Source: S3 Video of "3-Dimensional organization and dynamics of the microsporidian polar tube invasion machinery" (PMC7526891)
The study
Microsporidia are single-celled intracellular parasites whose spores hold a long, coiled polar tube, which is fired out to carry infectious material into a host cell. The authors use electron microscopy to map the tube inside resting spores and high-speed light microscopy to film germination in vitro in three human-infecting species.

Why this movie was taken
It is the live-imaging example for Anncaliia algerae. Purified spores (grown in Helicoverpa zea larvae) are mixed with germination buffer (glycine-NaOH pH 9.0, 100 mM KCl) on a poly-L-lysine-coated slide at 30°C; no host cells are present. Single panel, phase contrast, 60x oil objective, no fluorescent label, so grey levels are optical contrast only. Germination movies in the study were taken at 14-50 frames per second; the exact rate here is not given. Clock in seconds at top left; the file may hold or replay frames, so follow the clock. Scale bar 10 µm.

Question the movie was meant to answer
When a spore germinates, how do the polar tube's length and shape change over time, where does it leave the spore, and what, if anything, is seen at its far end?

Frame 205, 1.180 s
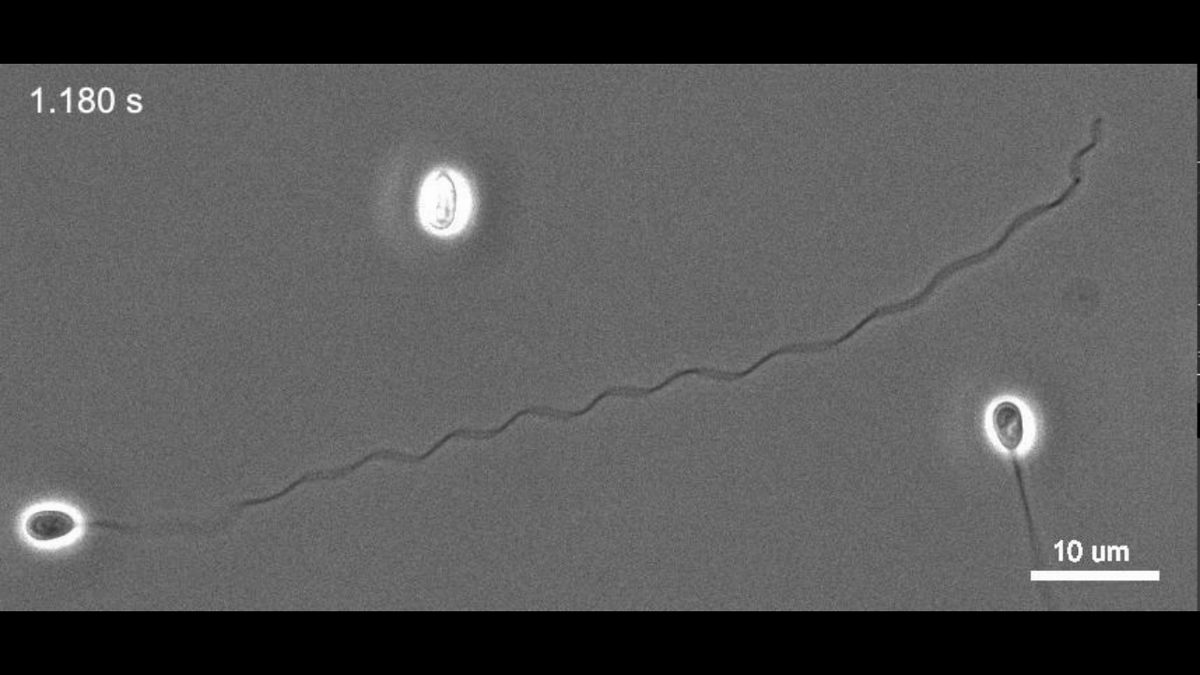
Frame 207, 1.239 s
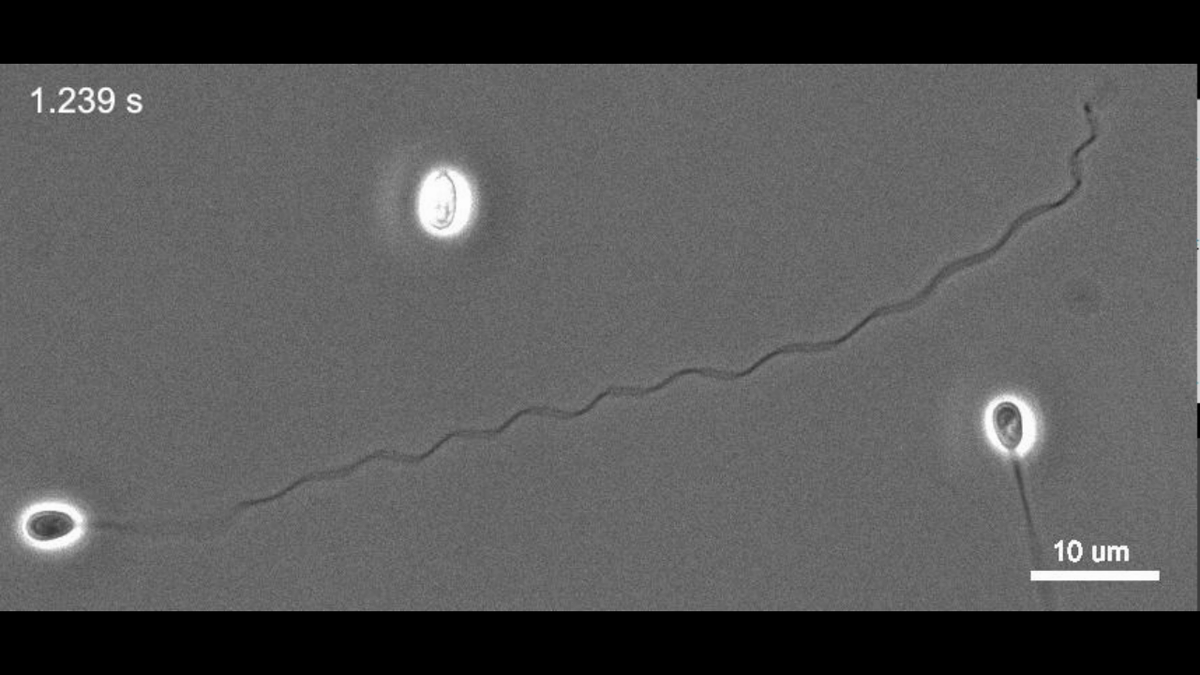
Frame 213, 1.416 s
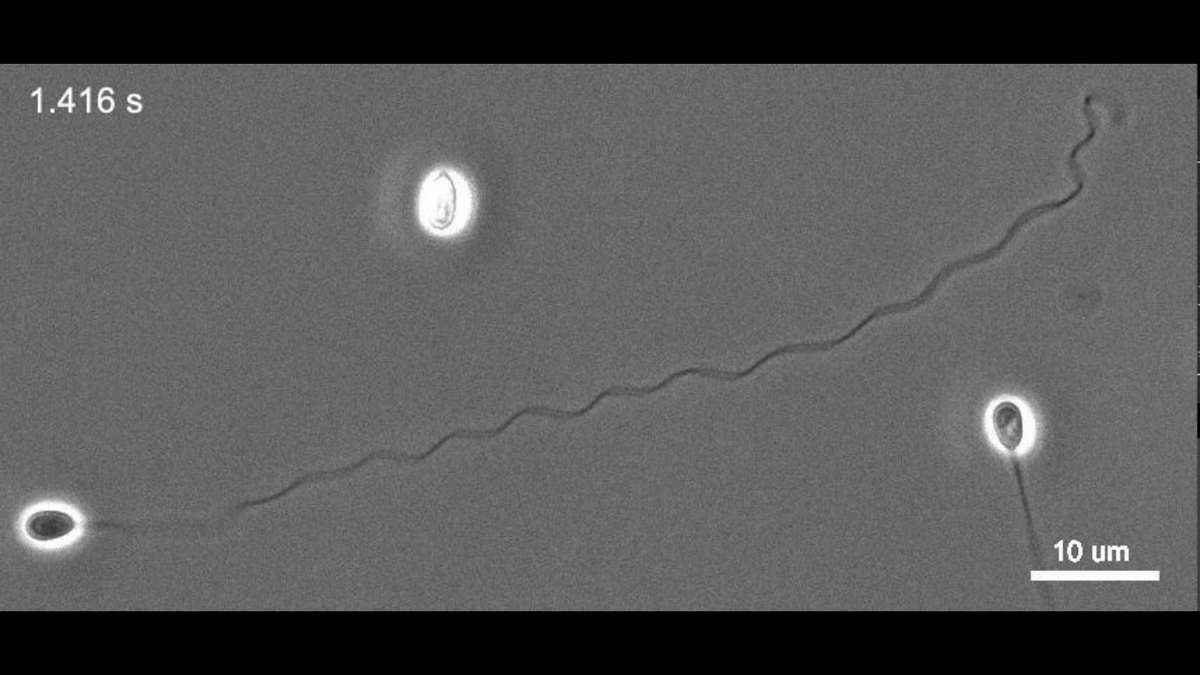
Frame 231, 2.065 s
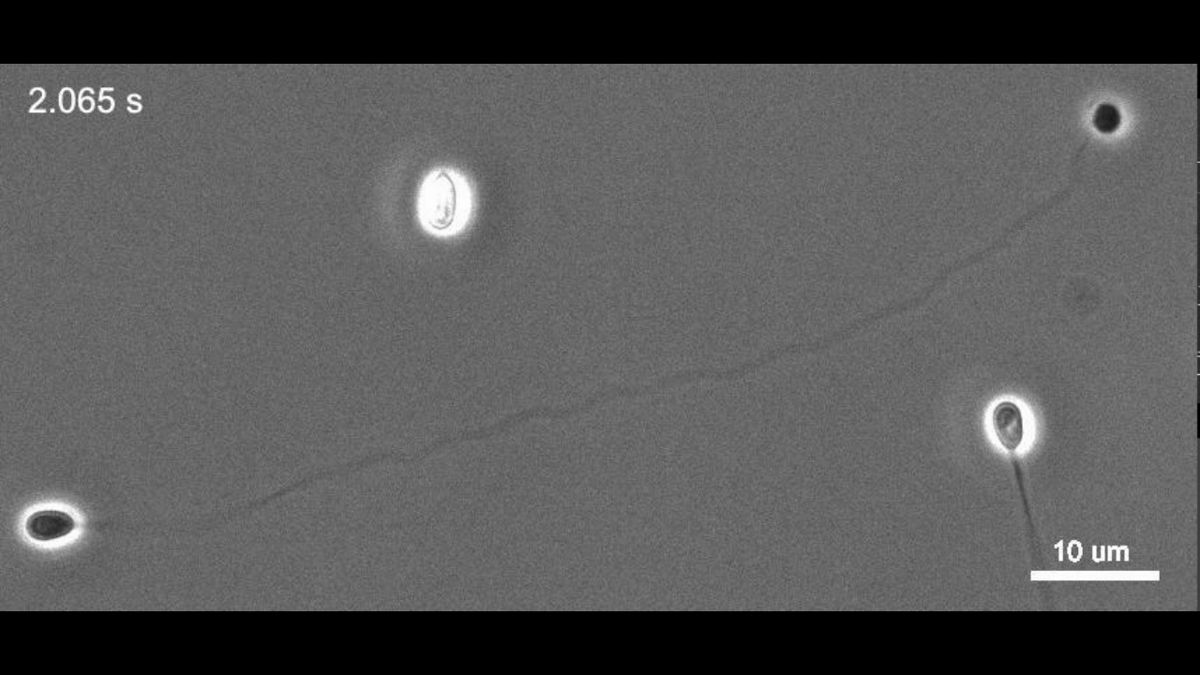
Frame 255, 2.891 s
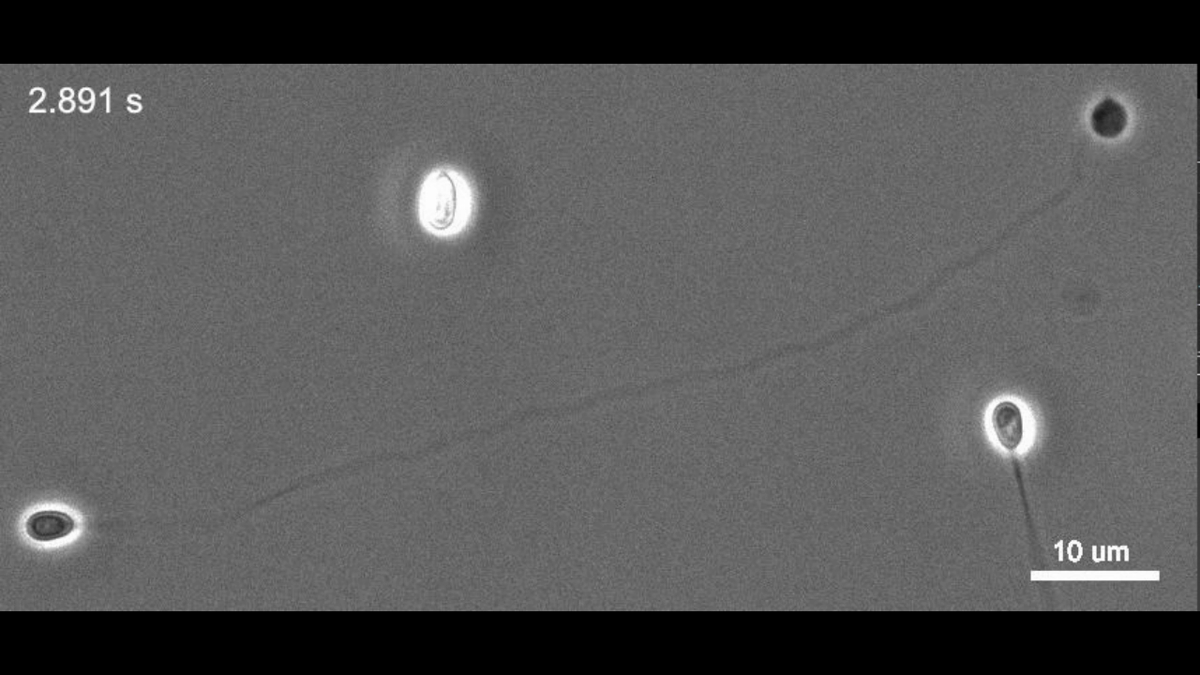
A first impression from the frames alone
The tube loses its waves and contrast as the body emerges. The shaft is wavy and dark at 1.770 s, visibly smoother at 2.006 s while the body is still small, and much fainter at 2.065 s. The earlier-fired neighbour's tube does not change, so a field-wide focus shift is unlikely. Loss of dense cargo can explain the fading. The flattening suggests that filling or internal pressure helped hold the waves, and that the shaft was not firmly stuck to the coated glass. Local lifting of the tube could contribute to both.

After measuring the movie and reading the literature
Parasite's fired tube relaxes as cargo leaves
When a microsporidian's infectious body emerges from its fired tube, the tube loses about half its waviness and half its darkness within about 0.2 seconds; the source paper already states the loss of waviness and its figure shows the fading.

The cause of this change is not tested by these movies: they show neither tube diameter nor pressure nor depth. What they show is the change itself, in one A. algerae discharge.

A microsporidian spore fires a long thin tube and sends its living contents through it. Here the tube lies as a wavy dark line for roughly half a second before a dark body appears at its end. On the slow playback, which holds all 50 frames 59 ms apart, wave amplitude is steady at 0.40 um until 1.888 s, drops as the first small body appears at 1.947-2.006 s, and settles at 0.21-0.24 um. Darkness falls to 38-60% of its former value by 2.065 s. About half the waviness remains, with each crest in place (r = 0.94), and the projected length shrinks 2%.

Artefacts do not explain the flattening. Early images dimmed to late contrast with real late noise still give 0.40 um, and strong blur no less than 0.34 um. Neighbouring spores, debris and an older tube are unchanged.

In other movies the flattening repeats in the one discharging tube where I measured it, E. intestinalis in S5, and is absent in the one stalled A. algerae tube, S7. Fading at cargo emergence appears in three of three further discharges, but unevenly: clear in S5 and in S4, while in S6 only the distal arc fades, then it darkens again over about 6 s before a second, broader fade. The stalled tube also lost about 23% of its darkness in one stretch. Contrast therefore also depends on something besides cargo, probably height or focus.

The best explanation is relaxation of a tube that its contents had stretched. Cryo-tomography in another species finds filled tubes wider and thinner-walled than empty ones. Pull from the distal end could contribute. The suggested fading front from spore to tip was not seen; the distal half had faded at least as far at 2.006 s.

None of this is new in kind. The Fig 4a legend says the waveform amplitude is reduced as cargo emerges and credits an earlier paper; its kymograph shows the flattening and fading; and Fig 4g and S9 Fig report the small shortening in 20 tubes. What remains is numbers and controls for one event. The observation is real, ordinary and already published.

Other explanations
1. Tube lifts out of focus with waves intact: about 8% as the cause of flattening in S3. Against: centreline amplitude halves, blur does not reproduce it, and the field is stable. As a contributor to the fading it is plausible (about 35%): late profile broader, S7 local fading, S6 reversible fading.

2. Axial pull straightens the tube (tip or spore taking up slack) without wall relaxation: about 20%. Against: crests do not shift towards the tip. For: the distal hook rearranges as the body appears, outside the measured segment.

3. Tracking bias on a faint tube: under 2%; contrast-matched controls in 2 of 2 movies tested (S3 a check, S5).

4. Spliced or repeated frames: excluded.

The remaining few per cent is left for unlisted causes.

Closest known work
Nearest: PMC7526891 (source, opened): reports the same waveform reduction at cargo emergence, plots the fading, and measures 3% shortening in 20 A. algerae tubes. Left as new: only numbers for one event (amplitude, darkness, fixed crest positions, no visible front) and controls. It cites reference 24 for the earlier report; I believe this is Frixione et al. 1992, but its reference list entry and that paper were not read.

PMC10931468 (opened at keyword passages): V. necatrix cryo-tomography, filled tubes over 120 nm, empty tubes narrower with a thicker wall, recoil suggested; different species, static, no waveform.

PMC10942582 (opened at keyword passages): same species; zigzag shape is static during ejection, buckling proposed to drive final cargo expulsion; no flattening found in the passages read.

PMC10468886 (review, opened at keyword passages): tube shortens rapidly once the sporoplasm is released.

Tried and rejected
First centreline trace left the tube for x above about 670 px because of a wrong starting path; its amplitudes and lengths are discarded (replaced by). Its neighbour-tube values do not depend on that path and are kept. One script stopped at a formatting error after valid window averages. S5 tracing in a check was wrong next to the spore; a check repeats it without that stretch. Darkness near the S5 tip in a check fell on a black neighbouring spore and was useless. The S6 window in a check picked up a spore halo; a check narrows it and adds the distal arc. A spore-to-tip fading front was sought in S3 and not found at 59 ms. The neighbour's tube in S3 is a focus control only: it leaves the field and may still be full.

